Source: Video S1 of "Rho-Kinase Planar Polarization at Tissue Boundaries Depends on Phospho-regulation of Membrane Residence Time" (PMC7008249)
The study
The authors examine how the apical transmembrane protein Crumbs relates to Rho-kinase and actomyosin in Drosophila epithelia, mainly in the embryonic salivary gland placode, an epithelial primordium of about 100 cells on either side of the ventral midline. They use tagged proteins, genetic manipulation, photobleaching and simulations.

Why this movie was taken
It is part of the basic description of the placode and its surrounding epidermis, with no experimental perturbation. The living embryo carries endogenously tagged Crumbs (Crumbs-GFP, green) and endogenously tagged myosin II heavy chain (Zipper-YFP, magenta). The matching figure stills use the opposite colours; those given here follow the movie's own caption. Single panel; confocal z-stack projections, 40x oil objective. Frames are 3 min apart, 35 frames. The related figure covers about embryonic stages 10 to 12. No clock or scale bar is visible.

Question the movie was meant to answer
How are Crumbs and myosin II distributed in the placode and the surrounding epidermis, and does this change over time?

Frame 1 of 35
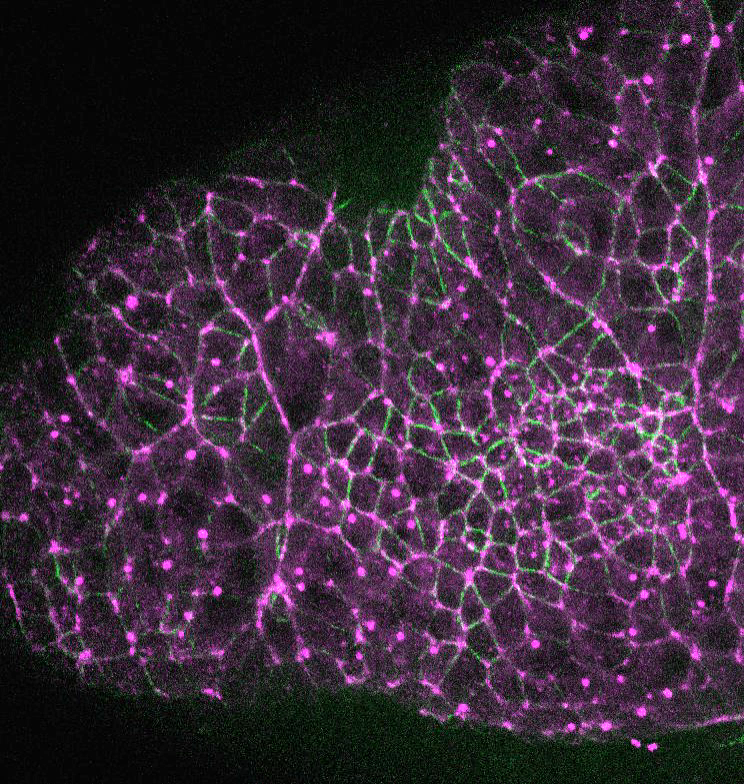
The embryonic epidermis here surrounds a patch of secretory cells, the salivary gland placode, which normally invaginates to form a tube. Each epithelial cell carries Crumbs around its apical edge, where it helps maintain apical identity. Myosin II, reported by its heavy chain Zipper, pulls on actin at junctions and across the apical surface. Junctional myosin can join up between cells into contractile cables, while apical-medial myosin helps shrink individual apices. Earlier placode work found Crumbs depleted where a myosin cable encircles the primordium, and linked Crumbs, through aPKC, to the removal of Rho-kinase from membranes. This unperturbed movie can show whether the two patterns are complementary and how they develop, but not which causes which.

The tissue is already patterned. A cluster of small-apex cells, probably the placode, has strong Crumbs outlines and myosin at junctions and in apical spots; no open pit is evident. Larger epidermal cells surround it. Myosin also forms long, smooth lines spanning several cells on both sides of the cluster, with little Crumbs along much of their length, whereas many short junctions nearby are Crumbs-rich. The straightness of these lines suggests tension, probably at compartment or placode boundaries. The scattered round myosin bodies may be midbody remnants from recent divisions.

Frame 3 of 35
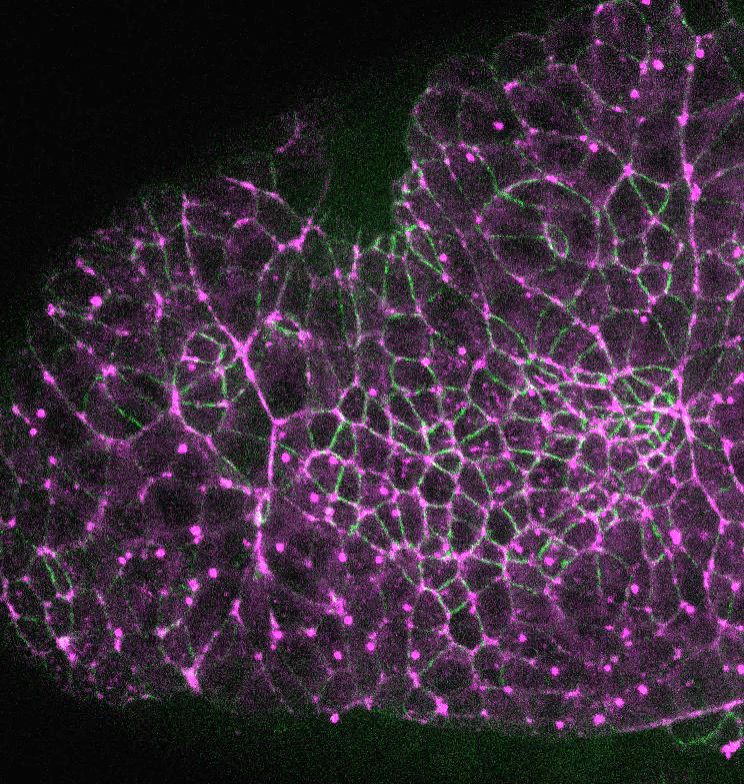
Apical constriction in the placode is becoming focused at one site. The smallest apices were spread across much of the cluster; they now crowd against the long myosin cable on its far side from the head, and some neighbouring apices are narrow and point toward this focus. In other placode studies, apical-medial myosin shrinks cells first at the posterior edge, where the invagination pit forms. This is probably the start of that process, though no opening is visible and medial myosin is hard to resolve here. Tissue movement and a changing surface angle could add to the crowding.

Crumbs is strong on the crowded outlines, as expected if apical membrane concentrates as the apices shrink, so this need not mean new recruitment. The adjacent cable stays rich in myosin and poor in Crumbs along much of its length, and so do the long myosin lines toward the head. The cables therefore persist as stable structures, even while cells and junctions around them shift.

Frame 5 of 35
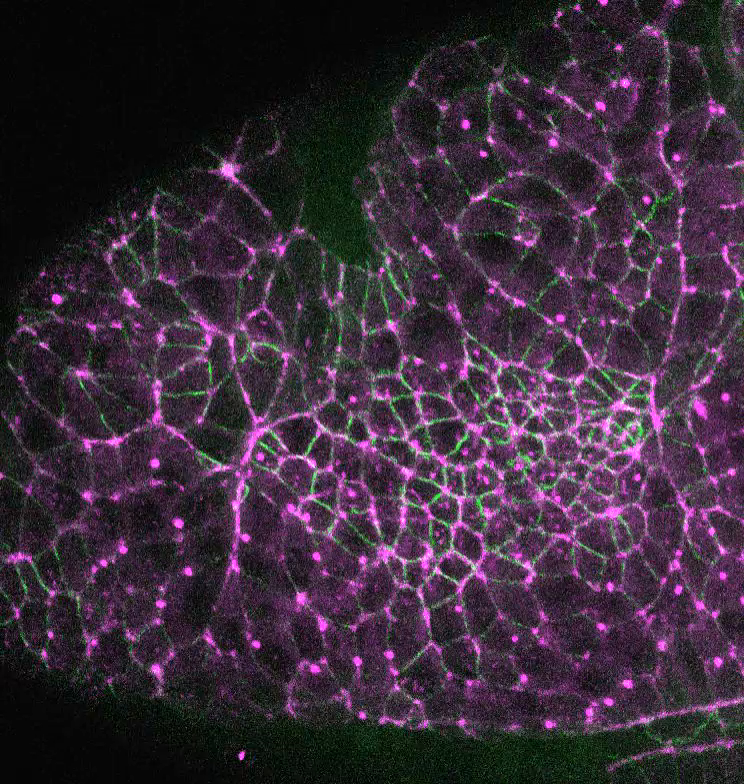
At the head-side corner of the placode, the myosin cable is reorganising so that it follows the primordium's edge. Earlier a straight cable ran past this corner, with only a weaker branch turning along the cluster. That branch has now strengthened, and the sharp kink has smoothed into a continuous arc over several cells, while the segment leading away from the cluster looks thinner. Rounding of this kind fits tension shared across cells, although tension is not measured here. Crumbs stays low along much of the arc but strong on short junctions that meet it from inside, so the two proteins differ even between edges of the same cell. The cable's position persists, but its local connections are less fixed than I implied earlier.

At the opposite end, the constricted apices form a tighter, Crumbs-rich knot against the cable, and small apices with myosin spots extend from it toward the placode centre. Constriction is probably spreading, but no pit opening can be distinguished.

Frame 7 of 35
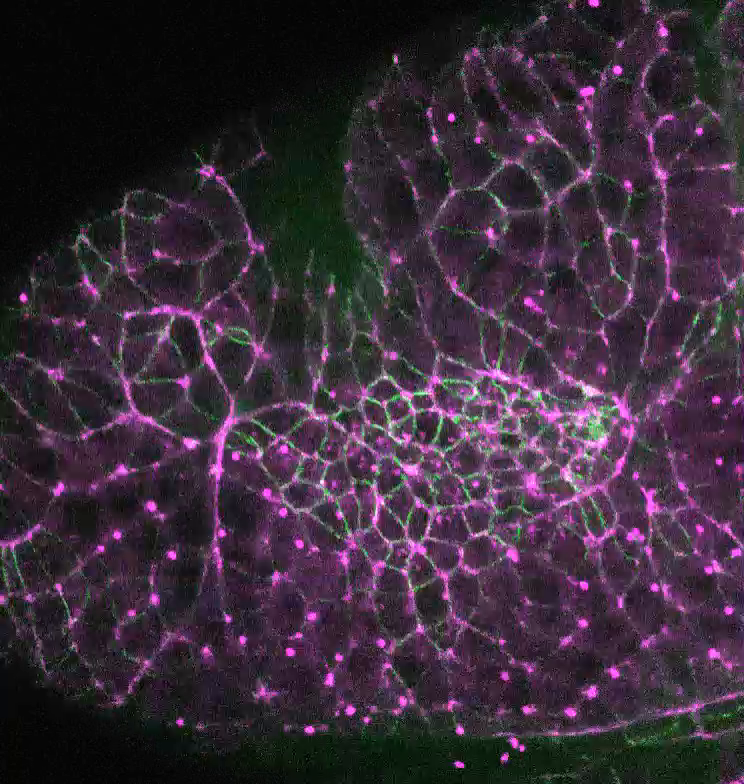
The placode's posterior border is now being organised into a curved, myosin-rich boundary, as its head-side corner was earlier. At frame 5 the cable ran nearly straight past the constricted apices. Over these 6 minutes a myosin line has come to hook around them, continuing along the dorsal edge and curving toward the ventral side. Cells probably link their junctional myosin end to end here, and shared tension smooths the edge, although inward pull from the shrinking apices could also bend it.

Crumbs is low along most of the posterior curve, but strong on the apices it encloses and on short junctions that meet it. The dorsal stretch is less clean, with both proteins present in places, so the complementarity is still partial.

The enclosed apices have packed into a denser Crumbs-rich clump. Their outlines now overlap in projection, as expected if the surface is starting to dip, but an open pit still cannot be resolved. The head-side arc has held its shape, which supports a persistent boundary there.

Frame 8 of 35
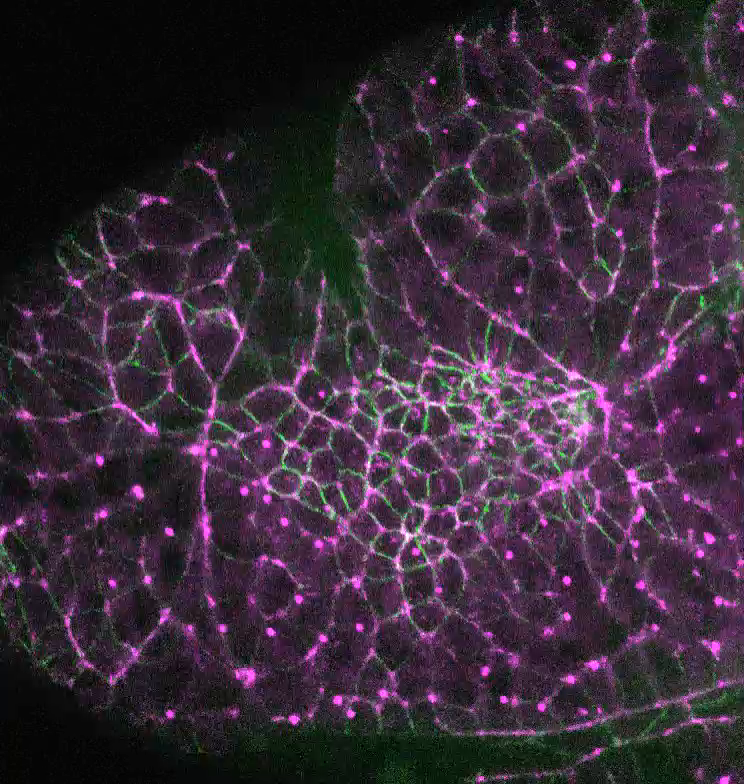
The myosin cables are still exchanging connections, even while the boundary they mark persists. At the head-side corner, the arc no longer joins the long cable smoothly: a gap with Crumbs-positive junctions separates them, and the cable runs nearly straight again. Myosin has probably shifted between neighbouring junctions, although a changing surface angle could exaggerate so quick a change.

At the posterior end, the ventral part of the hook has become less continuous, with myosin concentrated at a thick spot. A long dorsal line into the posterior corner, already nearly straight two frames ago, has regained strong myosin after dimming at frame 7, so its myosin fluctuates within minutes while its path persists. Crumbs remains low along much of this line but strong on narrow junctions just inside it. The enclosed apices look more blurred together, compatible with the surface sinking, but no pit opening is resolved.

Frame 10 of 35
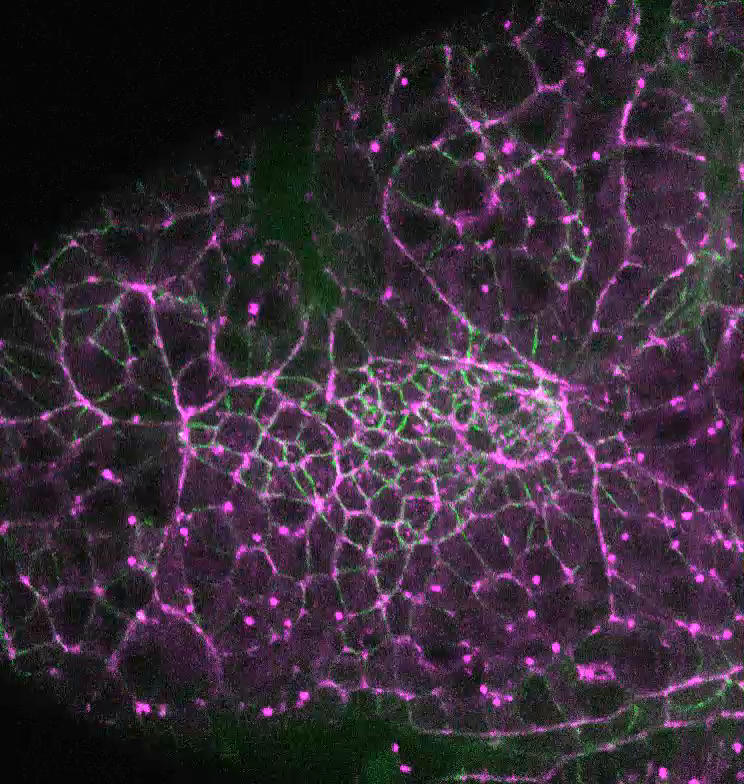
The constricting posterior cells are now gathered into a compact, rounded patch that myosin almost encircles. At frame 8 the ventral side of this hook was broken around a thick spot; in the latest frame a curved line continues along it, with little Crumbs, while Crumbs and fine myosin spots crowd inside. The spots may be apical-medial myosin shrinking the apices, or overlapping junctions seen in projection. This is the clearest sign so far of a local dip, probably the forming pit, but no opening is resolved and the closed curve appears in only one frame. From the posterior corner, a long myosin line has also become more continuous toward the ventral side, extending the boundary.

At the head-side corner, the gap of frame 8 proved short-lived: a thin myosin bridge formed first, then thickened to rejoin arc and cable. Crumbs remains on the short junctions meeting it from inside. The boundary thus seems to be remade within minutes rather than being fixed.

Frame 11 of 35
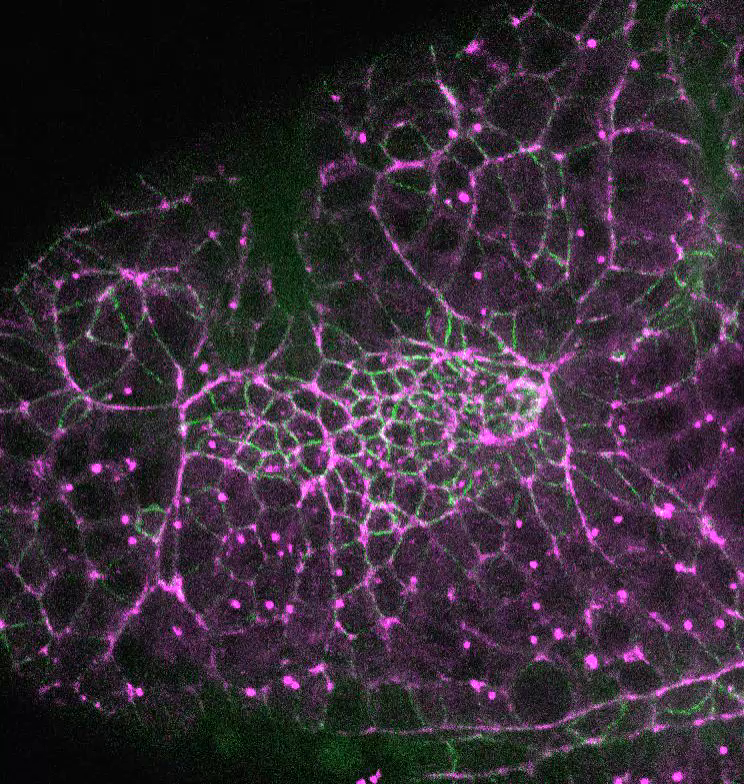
The posterior patch is holding its shape as a rounded, myosin-rimmed depression, probably the forming invagination pit. The curved rim seen at frame 10 has persisted and thickened at the posterior corner and along the ventral side, so it was not a one-frame accident. The rim is less complete toward the placode centre. Crumbs is bright just inside the posterior rim, where crowded or tilted apical membrane stacks up in projection; a dip fits better than an open lumen, which is still not resolved. Myosin and Crumbs overlap there, so they are not cleanly complementary at the pit.

Along the head-side dorsal edge, the myosin arc now runs strongly and smoothly from the corner well along the placode, extending the reconnection seen at frame 10. Crumbs is sparse on this outer edge but clear on the cell outlines inside. Many cells between this arc and the pit keep open polygonal apices, some with myosin spots, so strong constriction remains local and posterior.

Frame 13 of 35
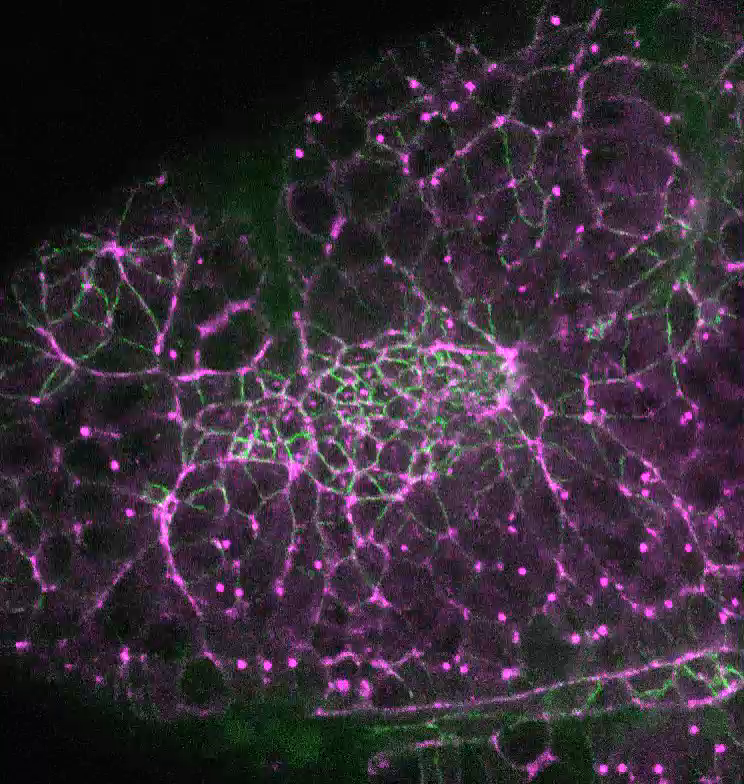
The forming pit is losing its round myosin rim, probably as its surface tilts or folds inward. The posterior edge first straightened into a squared, myosin-rich wall with Crumbs packed just inside. Within another 3 minutes it became hazy, leaving strong myosin mainly at its two corners, while outlines in the rest of the placode stayed clear. Such a local loss of outlines fits apical membrane tilting or sinking there, though projection does not show the shape of the fold. The round rim I described at frame 11 was therefore a brief configuration. A lumen is still not resolved.

At the head-side ventral edge, the long cable now curves onto the placode through a myosin line that was weak and patchy before. This line ends at a thick spot, and Crumbs-rich junctions lie just inside it, so the boundary seems to be extending ventrally, although Crumbs overlaps it in places.

Dorsal to the head-side corner, a rounded epidermal cell has gained a broad myosin bar, probably a cytokinetic ring. That supports a division origin for the scattered myosin bodies.

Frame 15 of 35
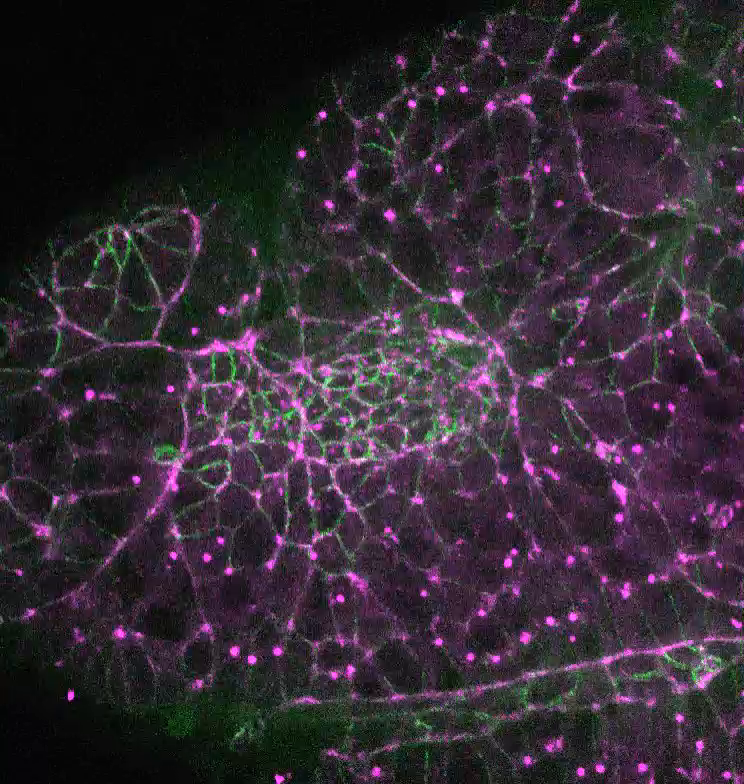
The boundary cables are rerouting through neighbouring junctions, now most clearly at the placode's head-side ventral corner. Here the cable forked into a strong curved branch and a faint diagonal one. Over 6 minutes the curved branch faded, while the diagonal filled in as a nearly straight, myosin-rich, Crumbs-poor line. Myosin was probably lost from one path and gained on the other as tension shifted, though cell movement could contribute. The line I took at frame 13 as a ventral extension strengthened briefly, then broke up. Farther posterior, the jagged ventral edge has smoothed into a myosin arc.

At the head-side dorsal corner, myosin has thickened along the cable, and two Crumbs-rich junctions meet it end-on from inside, a clear local complementarity. Just dorsal, the myosin bar shrank to compact spots, as expected for a closing cytokinetic ring.

Posteriorly, a continuous cable now sweeps past the hazy pit region, where Crumbs and myosin remain mixed; no lumen is resolved.

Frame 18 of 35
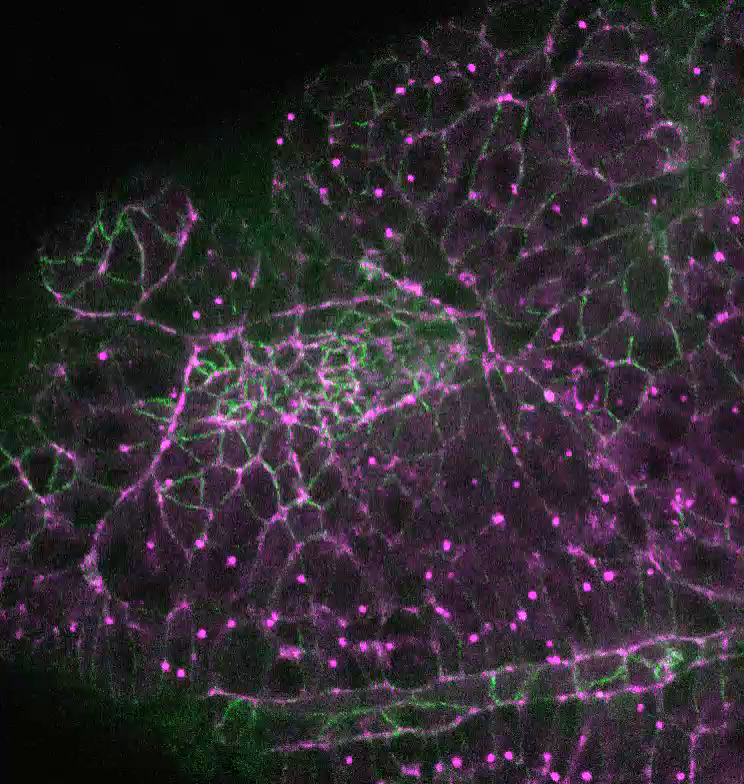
The placode's dorsal boundary is now being completed, so that the primordium tapers toward the posterior pit. At frame 15 the dorsal edge was jagged and dipped in behind the head-side corner, with only a faint myosin segment lying straight across part of the dip. After another 3 minutes this segment lengthened, then strengthened. It now runs nearly unbroken from corner to pit, with less Crumbs on much of it and Crumbs-rich outlines inside. In earlier placode work, a newly formed dorsal section joins two retained parasegment-boundary cables into a ring (PMC3562440), and this is probably that step. The ventral posterior edge straightened early, thinned, then refilled with myosin. Tension shared between linked cells probably straightens both edges, although inward pull from the pit could do the same.

Near the pit, separate outlines have given way to a diffuse haze in the Crumbs channel, as expected if apical membrane is sinking or tilting out of the imaged layer. No lumen is resolved.

Near the probable ventral midline, a second myosin line has become more continuous, leaving a strip of Crumbs-rich junctions between the two. Embryo rolling may have brought it into view.

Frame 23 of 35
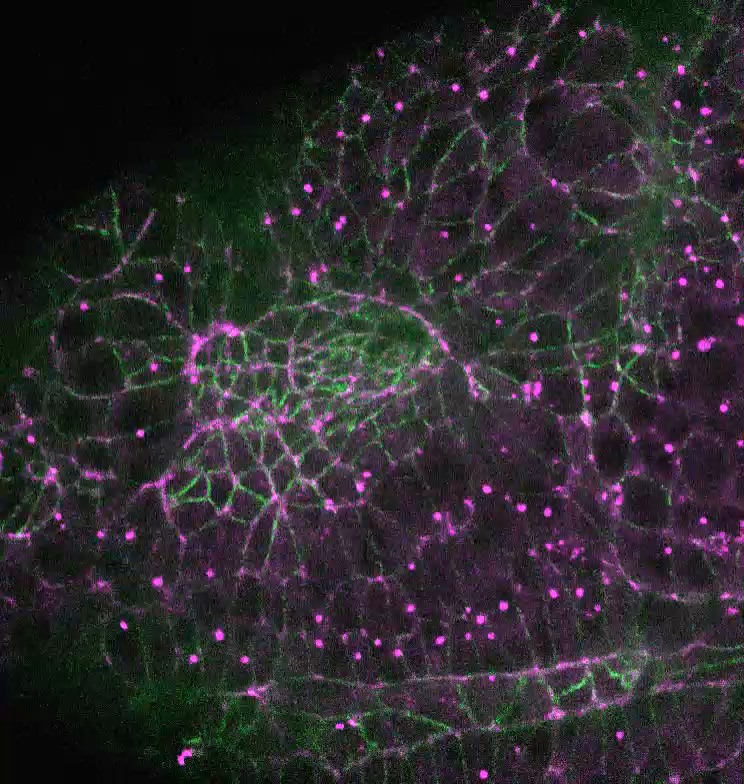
The placode's contractile boundary is closing in around the primordium as long cables leading away from it weaken. The cable running ventrally from the posterior corner faded first, within about 6 minutes, leaving a fan of thin junctions. On the head side, the long ventral cable broke up later, and the dorsal branch leaving the corner then lost continuity. Meanwhile, two myosin lines near the dorsal posterior edge joined, and they now form one smooth arc around the pit region, with Crumbs concentrated inside. My earlier picture of the long cables as stable structures was too strong.

Myosin has probably been redistributed among junctions, though tissue movement could carry segments out of focus. Behind the arc, bowed Crumbs-lined outlines surround a diffuse patch, supporting a deepening dip; no lumen is resolved. The head-side corner has compacted into a thick myosin hook beside small, clearly outlined apices.

In the posterior epidermis, a small Crumbs-lined ring has collapsed into a myosin-rich spot, possibly an apex closing as its cell leaves the surface.

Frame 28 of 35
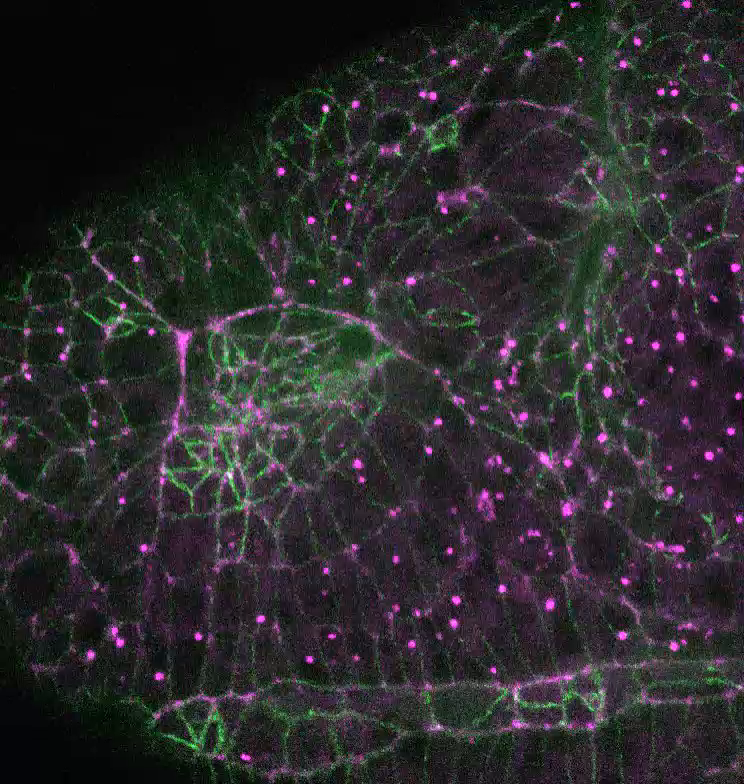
The placode keeps sinking beneath a smooth, apparently taut myosin boundary, most clearly at its dorsal posterior edge. This edge first peaked around a thick myosin spot and was patchy, then filled in within about 3 minutes and smoothed into a long arc, with far more myosin relative to Crumbs than the junctions it encloses. Just inside it, the diffuse patch already present at frame 23 has become cleaner: it now holds no cell outlines and very little myosin, while neighbouring apices stretch and converge toward the posterior corner. Its weak, structureless signal in the Crumbs channel resembles that of the grooves elsewhere in the embryo, so it probably marks surface dropping out of the imaged layer rather than Crumbs accumulating. This is the best candidate yet for the pit mouth, though projection cannot prove a lumen.

At the head-side corner, the compact hook has opened into a straight myosin edge, with Crumbs-rich narrow apices inside its ventral end. A small gap separates this edge from the arc.

Outward cables also returned: one from the head-side corner, and a weaker, Crumbs-containing line from the posterior corner. The weakening I described at frame 23 was therefore temporary. Short-lived myosin bars and rings in the epidermis fit ongoing cell division.

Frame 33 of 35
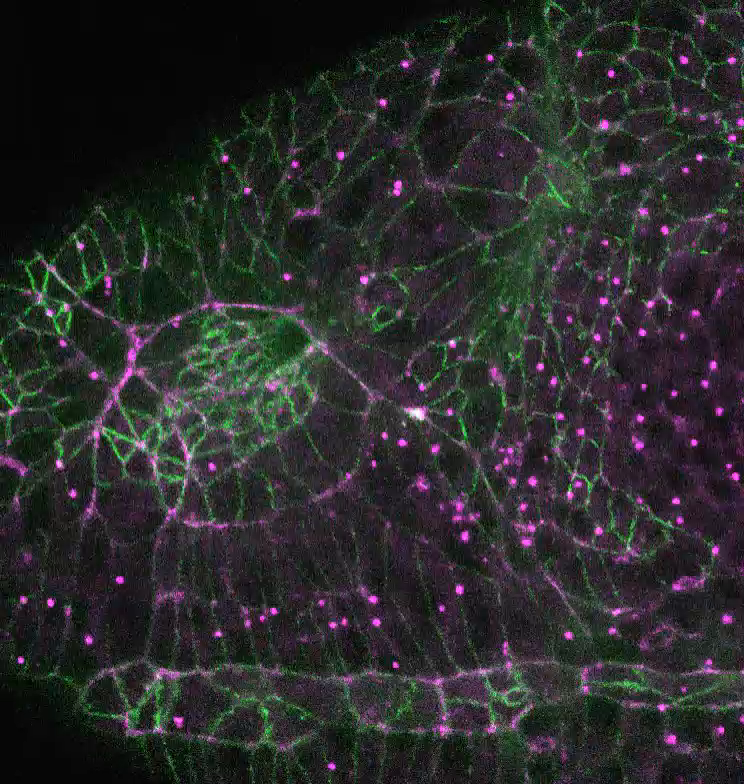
The placode is being drawn into a more continuous contractile ring while the pit persists beneath its dorsal posterior edge. The head-side edge first joined the dorsal arc. Within about 6 minutes it then kinked, split into thick myosin segments alongside a second branch, and fused into a smooth oblique cable. Its cells have probably shifted myosin between neighbouring junctions until a new path carried the load. The ventral edge changed last: a faint, jagged line rounded into a broken myosin arc, with elongated cells between it and the small, Crumbs-rich apices. Crumbs is lower along most of this outline than on the junctions inside, so complementarity now extends around much of the primordium.

The smooth, outline-free patch at the posterior corner has now persisted since about frame 20, nearly 40 minutes, with compressed apices converging on it, which strengthens its reading as the pit mouth; a lumen remains unproven.

The posterior outward cable also strengthened. A compact spot rich in both proteins appeared on it late, possibly a closing apex, showing that exclusion is not universal.

